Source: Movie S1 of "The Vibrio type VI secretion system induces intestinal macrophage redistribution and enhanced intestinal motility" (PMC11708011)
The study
The authors use live imaging of larval zebrafish to ask how a zebrafish-native gut bacterium, Vibrio ZWU0020, affects its host's intestine. They compare wild-type Vibrio with a mutant lacking the actin crosslinking domain of a type VI secretion system spike protein.

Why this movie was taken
It is the wild-type Vibrio example in the intestinal motility assay. A larva raised germ-free was inoculated with wild-type Vibrio alone at 5 days post-fertilization and filmed alive the next day (6 days, 24-30 h after inoculation). It is a single grayscale panel of differential interference contrast (DIC) microscopy, with no fluorescent marker and no overlaid arrows. The view is a segment of the posterior intestine, roughly 400 µm long. The assay was recorded at 5 frames per second for 5 min; this file has 300 frames and a printed clock running from 0.0 to 299.0 s, so about 1 s per frame. There is no scale bar, and the orientation is not labelled.

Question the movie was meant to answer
How does the intestine move over 5 min in a larva carrying wild-type Vibrio: how large are the movements, and do they have any regular timing or direction?

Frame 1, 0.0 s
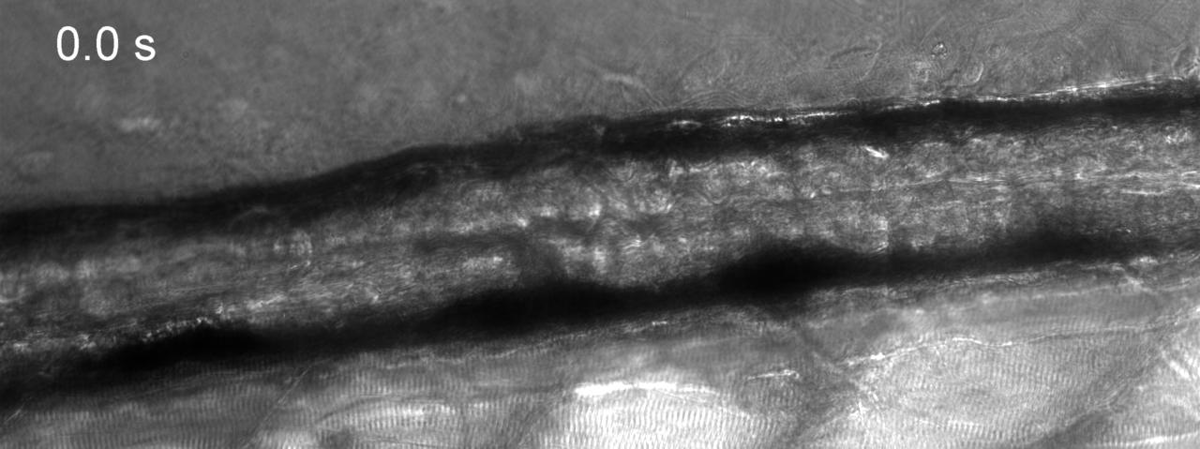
The larva's posterior intestine crosses the field as a tube: an epithelium around a narrow lumen, wrapped in smooth muscle and supplied by enteric neurons. The striated skeletal muscle of the trunk lies beside it, so that flank is probably dorsal. The dense bands along both sides are probably melanophores, with reflective iridophores edging the opposite, ventral band. They hide parts of the gut wall.

In larval zebrafish generally, gut muscle contracts in waves by about 6 days. Enteric neurons coordinate the waves, and pacemaker cells (interstitial cells of Cajal) probably help set their rhythm. Circular muscle narrows the lumen and longitudinal muscle shortens the tube, mixing and moving the contents. In earlier work the type VI secretion system of a related human Vibrio cholerae drove strong gut contractions (cited in PMC13229379). Whether the native strain ZWU0020 does the same is what this study asks, so the movie tests how far the wall moves, how regularly, and which way.

At this instant the tube is fairly even in width, with no ring-like constriction or open lumen. The epithelium is not uniform along it: one half carries lengthwise streaks, while mid-segment is patchy and bunched beside a jagged lumen line. That could be a contraction in progress or resting folds; one frame cannot tell. Individual bacteria cannot be identified here.

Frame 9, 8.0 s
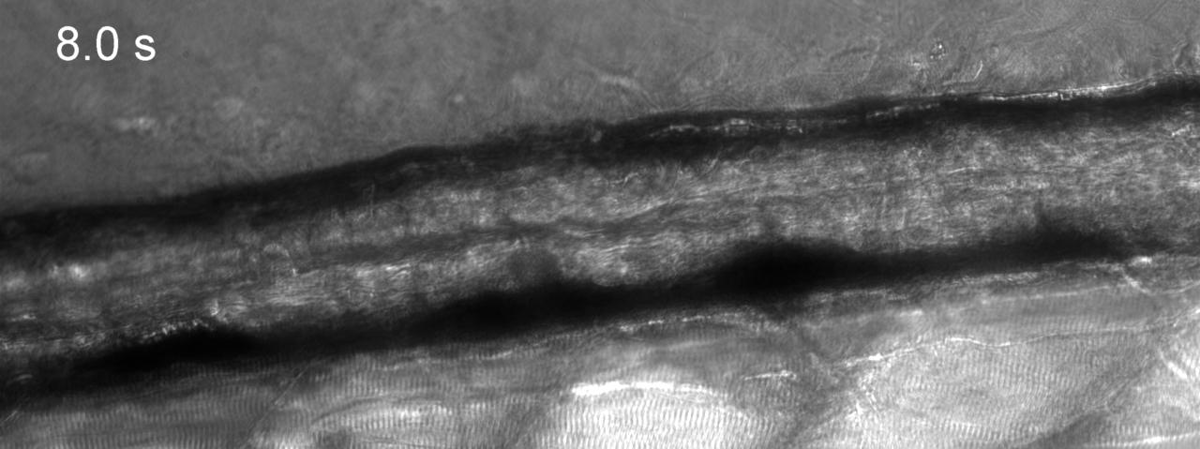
A wave of contraction is already crossing the gut, and its front leaves the field during these 8 s. The epithelium mid-segment, bunched beside a jagged lumen line, is pushed lengthwise toward one end (the far end). The tissue there moves by about 8-12 µm and the front passes it by about 5 s. Behind the front the wall is drawn into fine lengthwise streaks and slides back by up to about 10 µm toward the end the wave came from, so by 8 s most of the segment looks smooth. The trunk muscle alongside shifts only about 1 µm, so this is the intestine's own motion and not the larva moving.

Compression ahead of stretch is what a travelling smooth muscle contraction would produce. Circular muscle could be squeezing and lengthening the tube, or longitudinal muscle could be pulling on it; DIC cannot separate them. In the larval distal gut, labelled smooth muscle is mainly circular with only occasional longitudinal cells (PMC8821699). No ring constriction appears, although the outer ventral border at the far end bulges 2-3 µm as the front passes.

The uneven texture at 0 s was therefore a wave in transit. One wave gives no rhythm yet, and the anal end is unlabelled.

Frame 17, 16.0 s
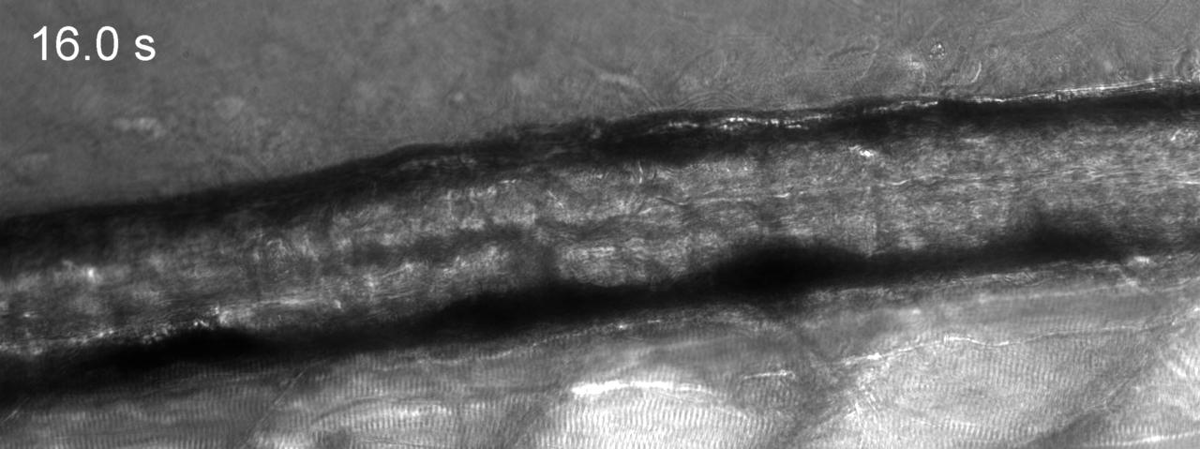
The gut is recovering from the wave that has just passed. Lengthwise streaks give way to rounded patches and an uneven lumen line, much as mid-segment looked at 0 s, so the smooth look at 8 s was the stretched phase. Tissue mid-segment and toward the far end goes on sliding back, away from the far end, by several micrometres until about 12-13 s. The half where the wave came from has already turned by about 11 s and drifts forward again.

Recovery follows the same order as the wave. Patches are clear in the starting half by about 11 s, and the far half follows at 13-16 s, when bright flecks appear near its lumen and outer wall. This fits muscle relaxing in sequence and the stretched epithelium springing back into its folds. No second front crosses, so this is probably not a new contraction. The flecks may be folds or luminal material entering the focal plane, so they are weak evidence of transport.

Bunched, smooth, then bunched again within 16 s is one wave and its recovery, which cannot establish a period. There is no ring constriction.

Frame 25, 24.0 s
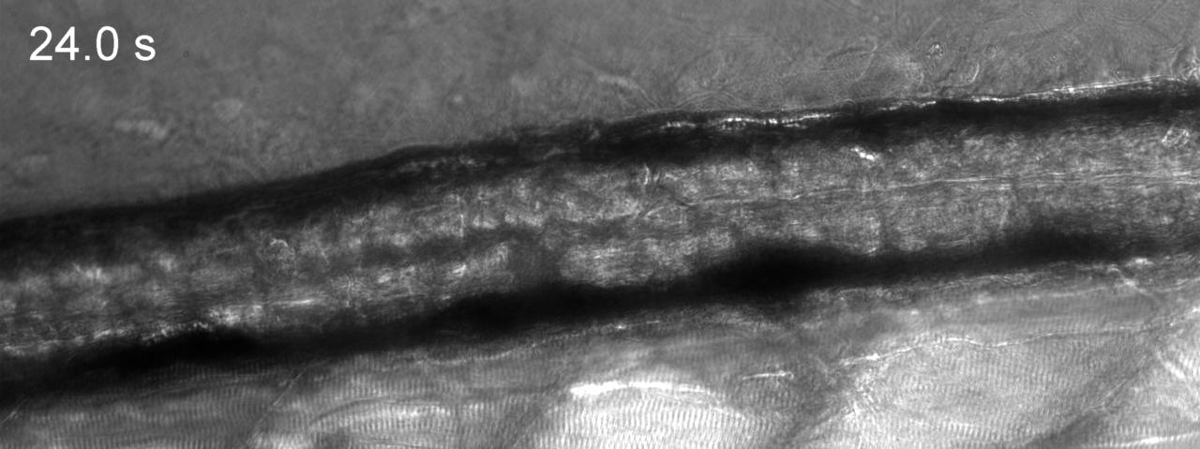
The gut has slowed and is settling into a resting, folded state after the wave. Most of the change comes in the first 3-4 s. At the far end, the last part to recover, the lumen line sharpens, and a crosswise edge, probably an epithelial fold or cell border, becomes distinct in the wall. Over the same time the rest of the segment drifts about 2-4 µm toward the far end, while the far end itself slides back by 1-2 µm or less. From about 20 to 24 s nothing moves by more than about 1 µm. The crosswise patches persist, and neither wall pinches inward.

The slow drift is probably tissue recoiling after the force has dropped, or muscle tone returning; DIC shows position, not muscle activity. The sharper line and edge could also be the wall settling in the focal plane.

A regular repeat of about 16 s should have brought back the smooth, stretched look of 8 s by now, and it has not. The movement so far looks like a burst followed by a pause. I see no clear transport of contents.

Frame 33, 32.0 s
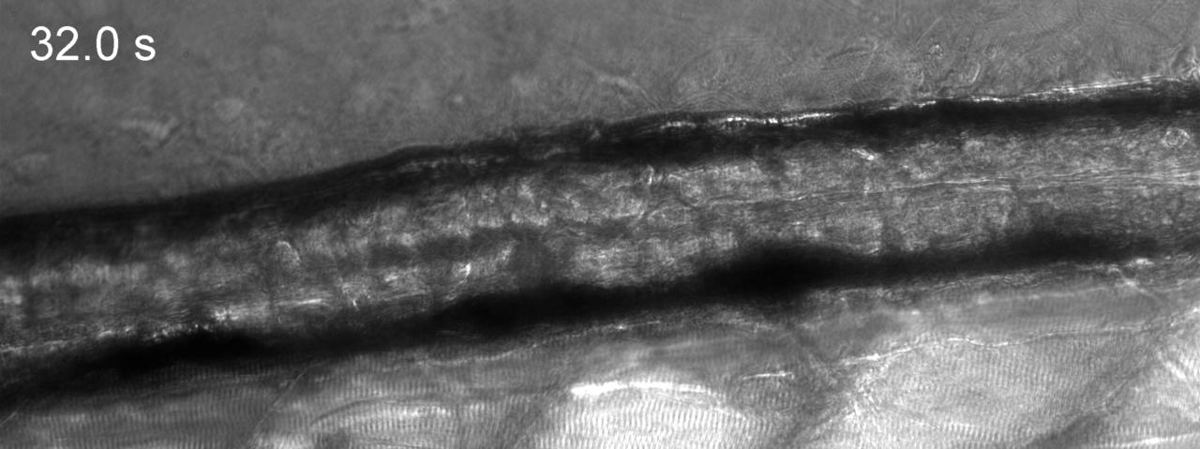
The gut is mostly still in its pause, but one end is creeping. At the end opposite the sharp lumen line, the inner wall drifts slowly toward mid-segment by about 2-3 µm over these 8 s. Its bright patches shift along the axis, and by 31-32 s more bright tissue has come in from outside the field. The drift fades with distance: about 2 µm at mid-segment, 1 µm beyond it and almost nothing at the far end, where the lumen line and crosswise edge hold. The bright row along the outer border and the trunk muscle stay nearly in place, so the inner gut layers are sliding against fixed surroundings. Neither wall pinches.

Because the creeping end advances more than the far end, the tissue between them is compressed, but by less than 1% of its length. The drift has run in the same direction since the last wave passed, so slow recoil is a likely cause. Muscle nearby starting to contract, or a contraction outside the view pushing this end, could add to it. Bright spots that fade or sharpen elsewhere are probably small focal changes.

The burst-and-pause reading stands. If this creep begins a new wave, the middle should be pushed forward within seconds.

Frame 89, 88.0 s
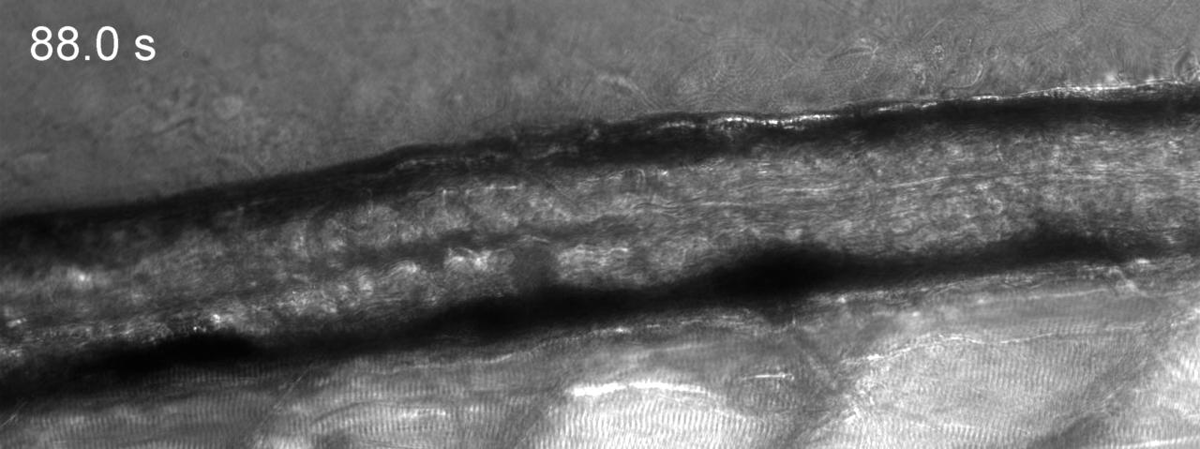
The gut fires two waves in this interval and is recovering from the second. The first starts at about 35 s, soon after the creep at 32 s. The creeping end is streaked by 37-39 s, tissue ahead buckles beside a fixed pigment patch at 38-40 s, and the front reaches the far end by about 42 s. Most of the segment is stretched at 45 s, patches return from 47 s, and the wall rests from about 59 to 66 s. By 68 s most landmarks are back within about 2 µm of their places at 32 s.

The second wave repeats the path. The creeping end is streaked by 70 s, tissue buckles beside the patch at 72 s, the front reaches the far end by 75-76 s, and most of the segment is streaked by 80 s. Both fronts travel at about 40 µm/s. The creeping end recovers first: its patches and rounded folds return by 84-88 s, while the far end stays streaked.

Compression ahead of stretch fits a travelling contraction of gut muscle, probably coordinated by enteric neurons; DIC cannot separate the circular and longitudinal layers. Stretched phases near 8, 45 and 80 s suggest about 35 s between waves, all running the same way. Neither wall closes into a tight ring.

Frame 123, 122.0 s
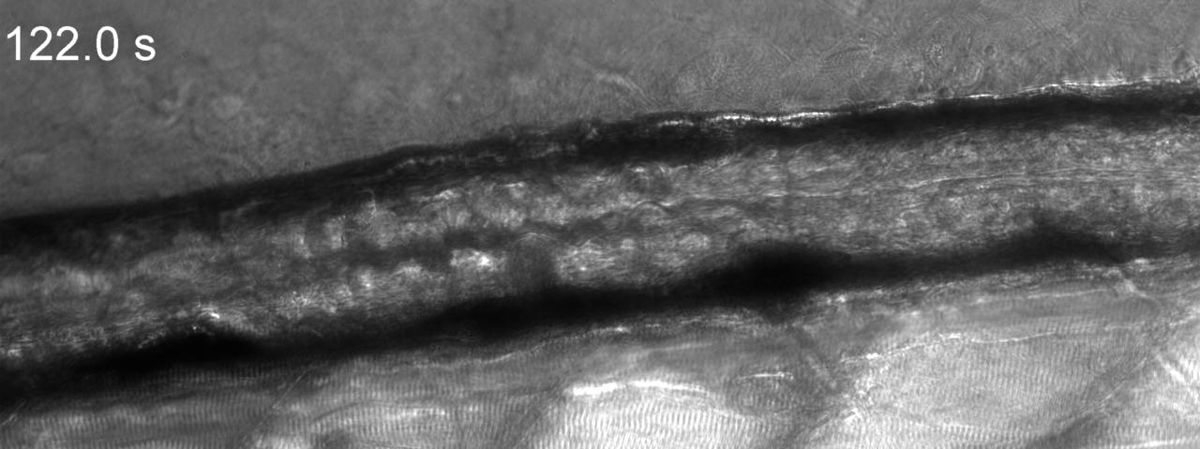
The gut finishes one recovery, fires another wave and is partway through recovering again. From 88 to 99 s the creeping end and mid-segment slide about 7-10 µm toward the far end, which regains its sharp lumen line and crosswise edge by 94-99 s. The creeping end is pushed forward from 98-99 s, and by 105 s it is streaked and stretched while mid-segment epithelium buckles beside the fixed pigment patch. The front passes mid-segment at about 107 s and reaches the far end by 110-111 s, at roughly 30 µm/s. A bright fold arches over the patch at 107-112 s, and by 111 s the far end is streaked too.

The creeping end again recovers first. At 122 s most of its folds and those mid-segment lie within about 4 µm of their places at 88 s, because both moments fall in the same phase of recovery. They are still about 5-10 µm short of their resting places at 99 s, so the return is not yet complete.

Stretched phases near 45, 80 and 111 s put waves about 31-35 s apart. The repeated order and direction fit pacemaker-driven, neurally coordinated contraction, though neither is visible here. No ring constriction or clear transport appears.

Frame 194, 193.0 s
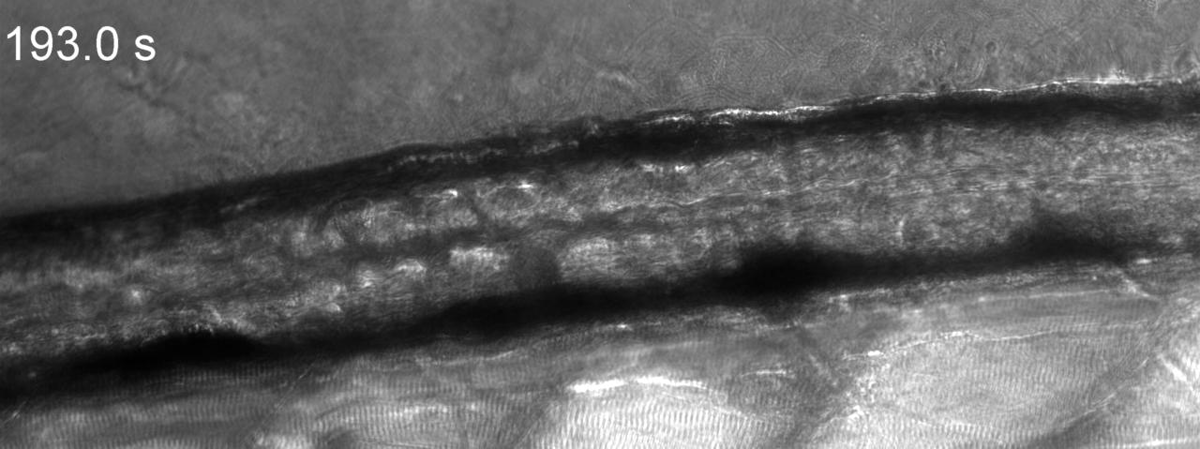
The gut sends two more waves through the segment in the same direction. It first completes the last recovery with a quick step at 122-124 s, when the creeping two-thirds of the segment jumps about 3-7 µm toward the far end almost together. The first new wave moves the creeping end from about 131 s, buckles mid-segment at 137-139 s and reaches the far end by about 143 s. The far outer ventral border then bulges several micrometres and settles about 2 µm outside its former place.

From about 155 to 169 s the wall is nearly still, with patchy epithelium and a jagged lumen line. The second wave begins to streak the creeping end at 173 s. By 175-177 s the epithelium ahead is bunched into tight folds mid-segment; by 181 s that region is stretched in turn, with tissue arching over the fixed pigment patch. The far end streaks by about 185 s as the creeping end recovers. Another forward step follows at 190-191 s.

Fronts pass mid-segment near 107, 138 and 176 s, so gut muscle probably fires in brief, coordinated bursts 30-40 s apart, separated by rest. Displacement is again mostly lengthwise and largely reversible, with no tight ring or clear transport of contents. A step shared by tissue far apart suggests a pull or release outside the view.

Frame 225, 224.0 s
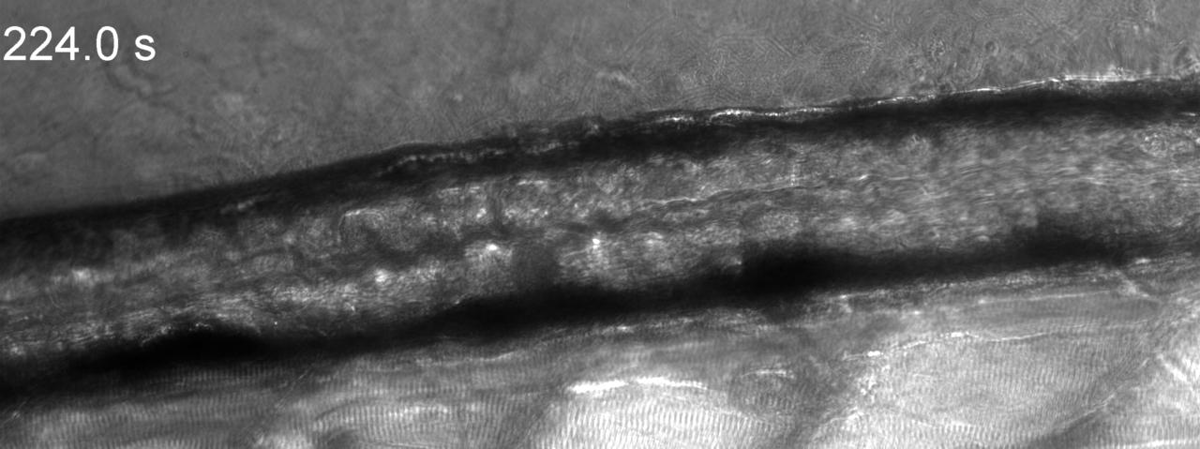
The gut has rested and then fired another wave along the same path. From 193 to 203 s the creeping end and mid-segment slide a further 4-5 µm toward the far end, keeping their patches and uneven lumen line, while the far end recovers and its crosswise edge sharpens. The wall is nearly still from about 197 to 206 s. At 207-208 s the creeping end is displaced, and by 210-214 s it is drawn out into lengthwise streaks along a straight lumen border. Ahead of it the epithelium buckles, first beside the pigment patch and then farther on, where the lumen line is thrown into zigzags at 213-216 s. By 219 s the stretch has passed mid-segment. At 224 s folds and patches are returning behind it, while the far end is still streaked and has lost its crosswise edge.

Fronts passed mid-segment near 176 and 211 s, about 35 s apart, so the rhythm holds. A slow pacemaker triggering enteric and muscle activity is probable but not visible. The outer border is not rigid: at the far end its ventral side stands about 2-3 µm outward from 216 to 223 s as the wave passes, then falls back. There is no tight ring or clear transport.

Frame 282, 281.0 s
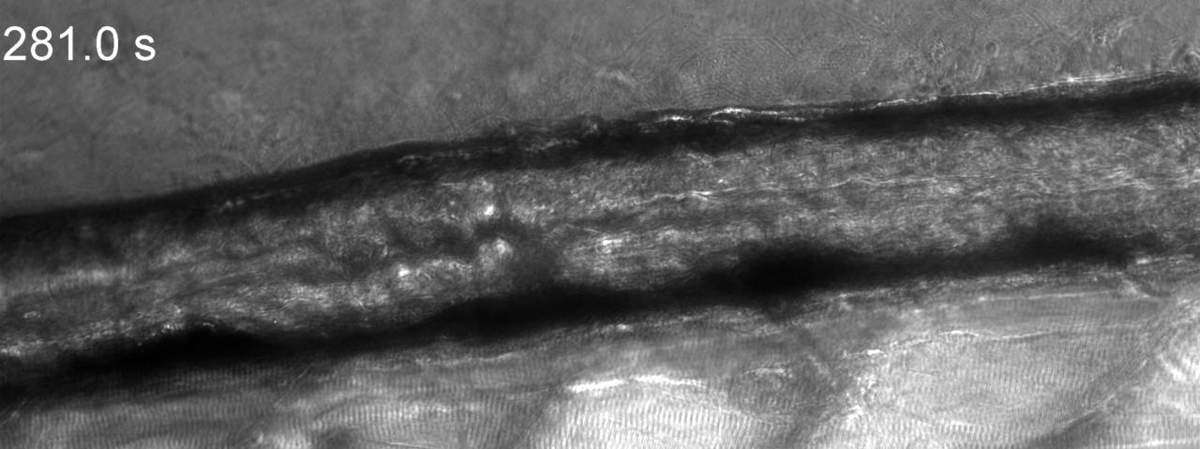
The gut completes its last recovery and two more waves, each on the same path, so its rhythm is holding. After a small forward step at 225-226 s the wall rests from about 227 to 238 s. The first wave streaks the creeping end by 239-240 s, buckles mid-segment at 242-246 s and reaches the far end by about 248 s. At 249 s the creeping end is still streaked and the lumen border arches over the fixed pigment patch. Mid-segment and the wall beyond it then return toward the far end in jumps at 252-258 s, by about 5-10 µm, and patches and a jagged lumen line are back by 257 s. This time the wall does not rest: over 257-265 s much of the segment slides slowly back by 4-6 µm. The creeping end bunches at 269 s and is stretched by 273 s, while epithelium beside the patch buckles. The stretch reaches mid-segment by 277 s, and at 281 s folds are returning there while the far end stays drawn out.

Mid-segment fronts near 211, 242 and 272 s put these waves about 30 s apart, in one direction, consistent with a pacemaker timing coordinated muscle activity. Compared with 224 s, the dark gap between the folds near the patch is wider, perhaps a locally opened lumen or a change in focal plane. No tight ring or clear transport appears. Whether Vibrio strengthens these waves cannot be judged from this larva alone.

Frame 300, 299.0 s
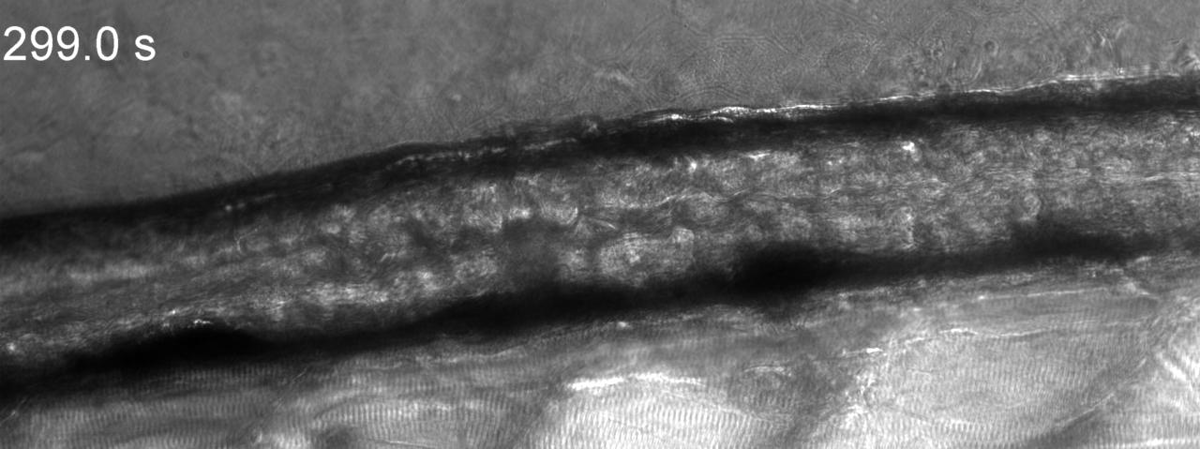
The gut finishes recovering from its last wave, rests only briefly, and then appears to start another as the recording ends. From 281 to 290 s the rounded folds and patchy epithelium return, first mid-segment and then toward the far end. Folds near the fixed pigment patch slide about 10 µm toward the far end, much of it in a quick step at 287-289 s shared by most of the segment. The wave's stretch had pulled them backward, against its direction, and tissue elasticity or relaxing muscle probably returns them. Most of this is over by 290-293 s, and the wall then drifts back by no more than about 3 µm to 296 s.

From 296 s the creeping end is pushed forward by up to 4-5 µm, and by 299 s it is streaked lengthwise again, while the wall beside the patch has shifted 1-2 µm forward, as it does when compressed ahead of a wave. The previous wave began to move this end at about 267 s, so this onset comes about 29 s later, at the short end of the spacings so far. Its passage is not recorded.

Overall, this gut moves in repeated, one-way, largely reversible waves about 30-39 s apart, without a tight ring or clear transport. Whether one-way means anusward is unknown, because orientation is unlabelled.

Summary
The gut moves by travelling waves of smooth muscle contraction, probably paced by interstitial cells of Cajal and coordinated by enteric neurons, although none of these cells can be identified here. In each wave the epithelium ahead of the front buckles and is pushed forward by roughly 10-20 µm. Behind the front it is drawn into lengthwise streaks and slides back, then regains its folds. Each wave sweeps one way, from the end I called "creeping" to the far end, in roughly 8-12 s at about 30-45 µm/s. At 88 s the creeping end has recovered while the far end is still streaked; at 299 s the creeping end is stretched again.

Nine waves passed, reaching the far end near 2-5, 42, 76, 111, 143, 180, 217, 248 and 279 s, and a tenth was starting at 296 s. The first was already in progress at 0 s. Recovery often ends with a quick forward step shared by much of the segment, clearest at 122-124, 190-191 and 287-289 s. After most waves the gut rests for several seconds to about 18 s.

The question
The movie answers this largely. Timing: waves recur every 29-39 s, about 34 s on average (1.8 per minute). In another study, regular gut movements at 7 days ran at 1.7 ± 0.5 per minute and spread tailward (PMC8821699), but far more slowly (about 3 µm/s, measured at 8 days), so they may not be the same event. Direction: all nine waves ran the same way, probably anusward by comparison with that study, but orientation is unlabelled. Size: tissue is displaced about 10-20 µm lengthwise at up to nearly 10 µm/s. The epithelial tube, about 35 µm wide between the pigment bands, widens by only 1-3 µm as the front passes in parts of the segment, and the far ventral border moves outward a few micrometres. No tight ring or clear transport appeared.

In the paper's example of a larva carrying the mutant, waves run the same way across the view at a similar spacing (about 27-34 s), but the wall's root-mean-square lengthwise speed is about 0.5 µm/s, against 1.6 µm/s here. With one larva each and different views, this fits stronger contraction at an unchanged rhythm but does not prove it.

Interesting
1. The far ventral border moves outward near 143 s and settles about 2 µm beyond its earlier place, reaching 3-4 µm from its starting position by the end, while trunk muscle shifts no more than about 2 µm along the body and under 1 µm across it. Other parts of the border show no such lasting step. The gut may have gained volume or lost tone there, or pigment cells or focus may have shifted. The shift is fairly sure, the cause is not. Imaging a fluorescent luminal dye in z-stacks would test it.

2. Tissue far apart jumps forward together about 10-15 s after the front passes mid-segment. The jump at 252-258 s probably explains the second, smaller border disturbance near 259 s, which is then recovery and not an extra wave. A release of muscle, or a pull from the gut beyond the view, could do this. The timing is fairly sure, the cause is a guess. Filming the adjoining gut and vent with calcium imaging of muscle and enteric neurons would test it.

3. Folds are pushed forward, pulled back and returned, with little net displacement. Such waves may mix more than they transport. Low confidence, since contents cannot be followed. Tracking luminal beads together with labelled circular and longitudinal muscle would test it.

